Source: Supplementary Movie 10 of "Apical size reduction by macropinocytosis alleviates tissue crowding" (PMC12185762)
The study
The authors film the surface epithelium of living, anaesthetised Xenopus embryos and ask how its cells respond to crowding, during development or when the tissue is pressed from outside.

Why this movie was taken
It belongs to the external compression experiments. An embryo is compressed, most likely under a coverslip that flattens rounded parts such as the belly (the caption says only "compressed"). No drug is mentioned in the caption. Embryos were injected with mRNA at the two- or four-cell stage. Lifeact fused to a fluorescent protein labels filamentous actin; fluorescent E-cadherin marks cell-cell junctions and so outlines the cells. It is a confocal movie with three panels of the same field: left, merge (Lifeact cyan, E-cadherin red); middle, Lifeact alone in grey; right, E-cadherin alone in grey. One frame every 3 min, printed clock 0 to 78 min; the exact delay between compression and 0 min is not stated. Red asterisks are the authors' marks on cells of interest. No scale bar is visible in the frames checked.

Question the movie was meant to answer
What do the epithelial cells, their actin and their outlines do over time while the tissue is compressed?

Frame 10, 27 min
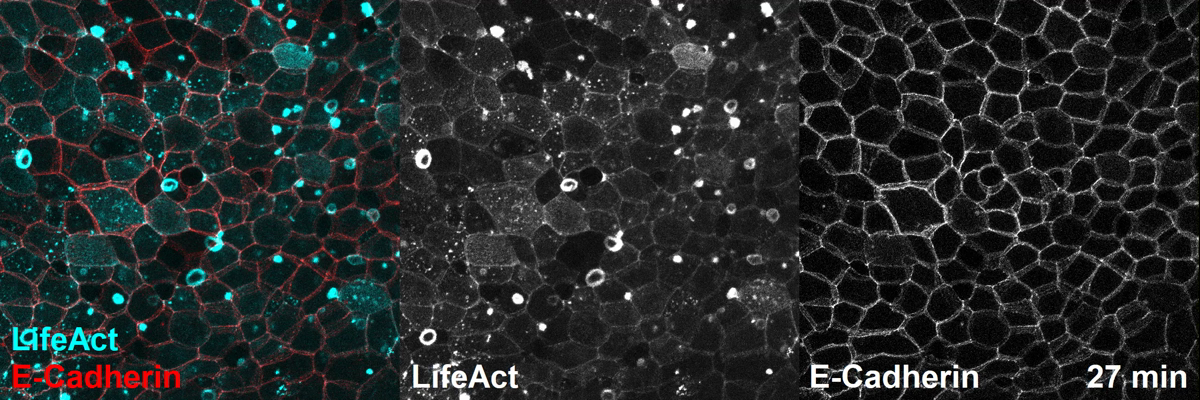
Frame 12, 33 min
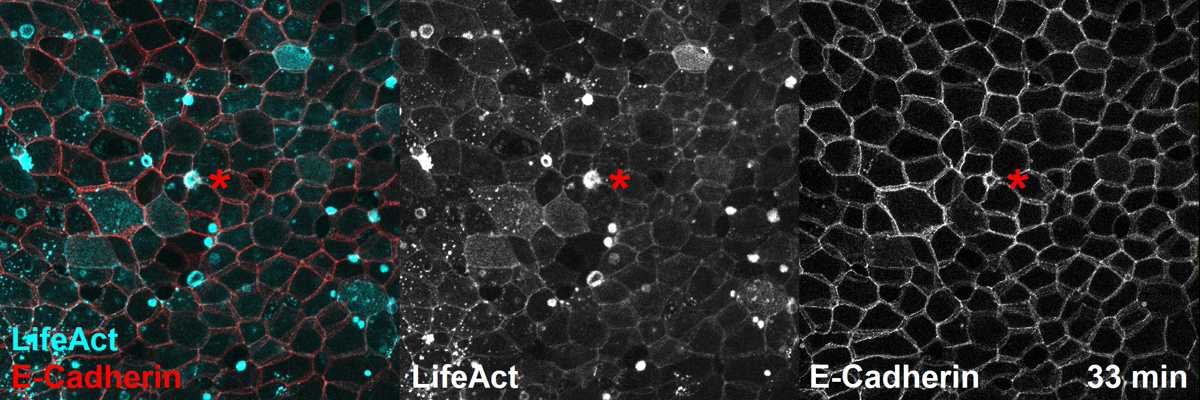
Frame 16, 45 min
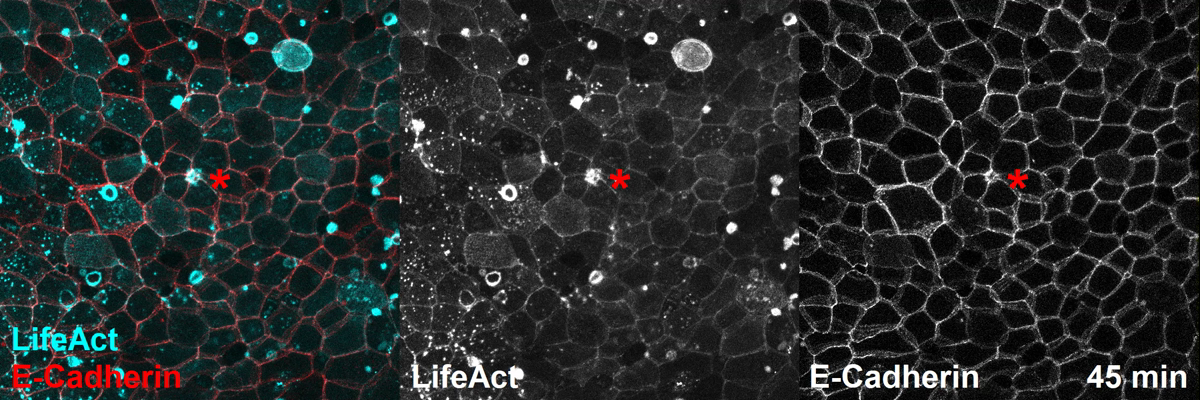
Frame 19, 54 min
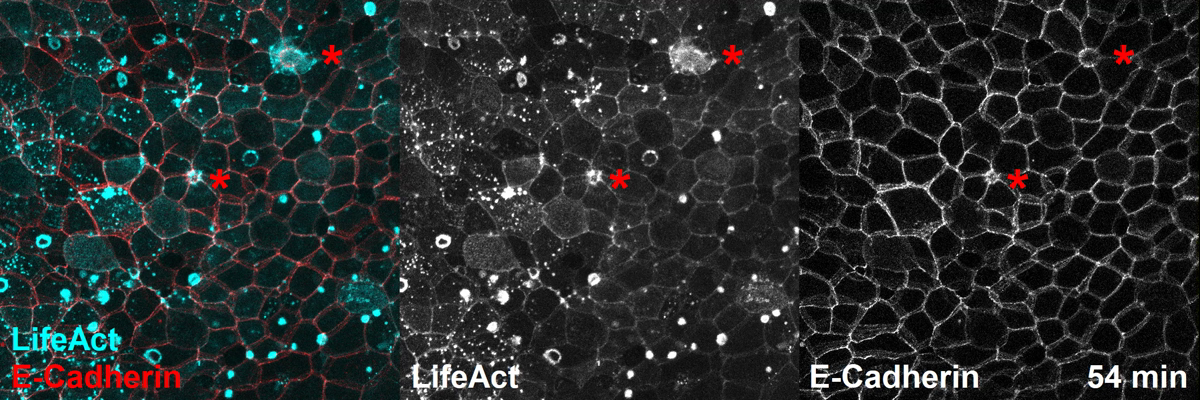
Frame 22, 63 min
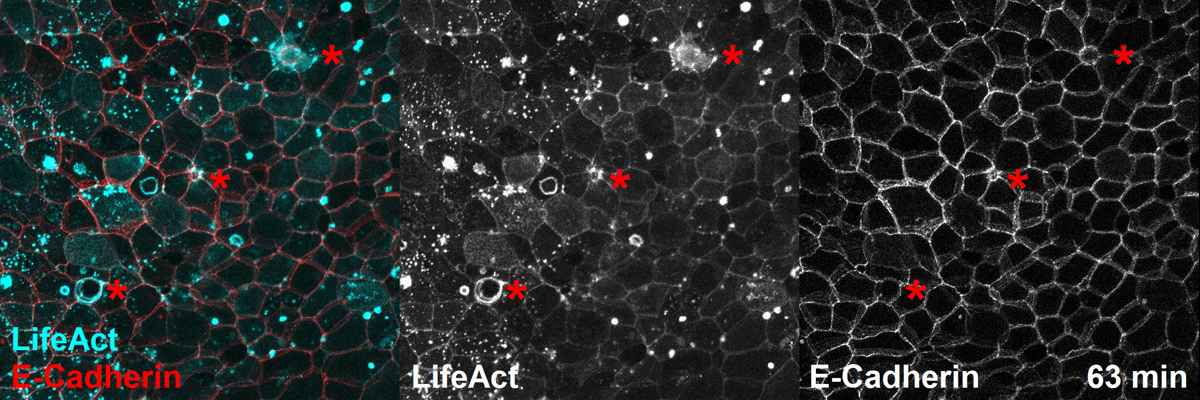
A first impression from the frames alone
Departing cells round up and seem to widen before they contract. The first cell's outline widens slightly as actin encircles it at 30 min, then collapses by 33 min. The third widens by about two thirds between 60 and 63 min, then collapses by 66 min. The second shrinks slowly until 42 min, but at 45 min it is round and by eye looks wider than at 42 min, before collapsing by 48 min. A simple purse string predicts steady narrowing. A brief widening suggests an earlier step, such as loss of neighbour tension, swelling, cortical stiffening as in mitotic rounding, or the cell bulging through the focal plane. It lasts one frame in each cell, so it would be easy to miss.

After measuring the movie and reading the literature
Two of three departing cells widen before collapsing
In the last frame before collapse, all three marked cells of one squeezed frog embryo gain a bright ring of actin and two of the three widen at their junctions, but with one flat image every three minutes the cause is untested.

The tests that would settle the cause cannot be run here: depth (z-stacks), a volume marker, a tension or myosin reporter, faster frames, and labelling that separates the leaving cell's actin from its neighbours'. Repetition is also untested: no other extrusion was found in three more movies. Everything below rests on three cells in one embryo.

When the embryo's skin is pressed, some cells leave the sheet. In all three marked cells a bright actin ring surrounds the whole perimeter for one frame, and the next frame shows a collapsed rosette. Two of the three also widen at their junctions in that frame. The first grows by about a quarter to a third, and each of its five neighbours shrinks; their losses (117 px2) nearly equal its gain (135 px2). The third grows most: watershed x1.69, inner contour about x2, with its readable side neighbour shrinking. The second does not widen: its outer contour falls 7% and watershed falls 26%; only its bright actin body looks wider.

Measurements against the reading matter. Compared with 1,902 ordinary cell-steps, the first cell's widening ranks near the 96th percentile, notable but not extreme alone, and its gain in roundness is ordinary (91st). The second's roundness gain is borderline (95th). Only the third is extreme in both (98.6th and above), and its outer measurement depends on settings. The field as a whole is steady, with a median ratio of 1.01 in each event step, so global focus or drift is not the cause.

I favour cortical rounding of a slanted or pinched cell, because side walls show as double outlines beforehand and the ring in the first and third cells lies on the earlier outer outline. This is inference; local bulging through the plane and relaxation after shrinkage remain open. Macropinocytic rings do not widen or round the outline, and no division follows. A purse string also produces rounding, so only the outward junction movement in two cells is unexpected.

The source paper counts extrusions, and Fig. 5j appears to show this field at 9 and 90 min only; Supplementary Fig. 3 does not follow extruding cells. The nearest opened precedents are rounding before extrusion of Src-transformed zebrafish cells and shrink-relax-extrude in MDCK cells. What is left as new is small: a one-frame junctional widening in two of three cells of compressed normal epidermis, not found in the passages read from a limited search.

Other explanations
(1) Geometry: the cell bulges or tilts through the imaged plane, or another contour becomes bright. FOR: no z-stack; double contours; best reading for B, whose Lifeact body alone widens. AGAINST: neighbour losses nearly balance A's gain (117 of 135 px2), though a local bulge through one plane could also give that. About 22%.
(2) Swelling, or relaxation after shrinkage. FOR: B and C shrink slowly first; MDCK cells shrink, relax, then extrude (PMC12571905). AGAINST: A is flat beforehand; B does not re-expand at its outer contour; area is not volume. About 15%.
(3) Macropinocytic ruffle over the whole apex. FOR: similar bright ring. AGAINST: the comparison ring at frame 22 leaves its cell's outline polygonal; Movie 9 rings do not round their cells. About 5%.
(4) Mitotic rounding. AGAINST: 0/3 divide; all collapse by the next frame. About 3%.
(5) Neighbour purse string alone. FOR: raised line tension also rounds cells (PMC9233712), so rounding does not count against it; B fits it. AGAINST: does not explain outward junction movement in A and C. About 5%.

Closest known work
Nearest: PMC6224566 (opened, passages): vSrc zebrafish EVL cells round up and grow taller before a ring constricts; rounding is called an early stage of extrusion, and Dbl3-driven apical expansion is likened to it. Same: shape change before constriction. Differs: oncogene-driven, no compression. What is left as new: a junctional widening lasting one frame, with a perimeter actin ring, in 2 cells of a compressed normal vertebrate epidermis.
PMC12571905 (opened, passages): crowded MDCK cells shrink, relax, then extrude. Same: order of shrink, regain, leave. Differs: volume in cultured cells; no actin ring in the passages read.
PMC9233712 (opened, passages): purse-string extrusion rounds cells while area falls. Differs: no widening in the passages read.
PMC10482390 (opened, passages; same lab): apical and basal extrusion of Xenopus multiciliated cells. Differs: no pre-collapse shape measurement in the passages read.
PMC7810754 (opened, passages): extrusion purse strings are tilted in z, which supports the geometry rival.

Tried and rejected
My first draft said rounding was confirmed in 3/3; comparison with the null showed A's gain within ordinary variation, so this was withdrawn. The idea that A's widening is only a change in which contour is bright was weakened by its five shrinking neighbours. Flood fill leaked. The contour merged two cells for B at frame 3. One null run returned nothing and was replaced. A vanished-cell search was swamped by over-segmentation. The persistent-actin search missed B and C. Neighbour balance failed for C's upper and left neighbours and for one of B's.

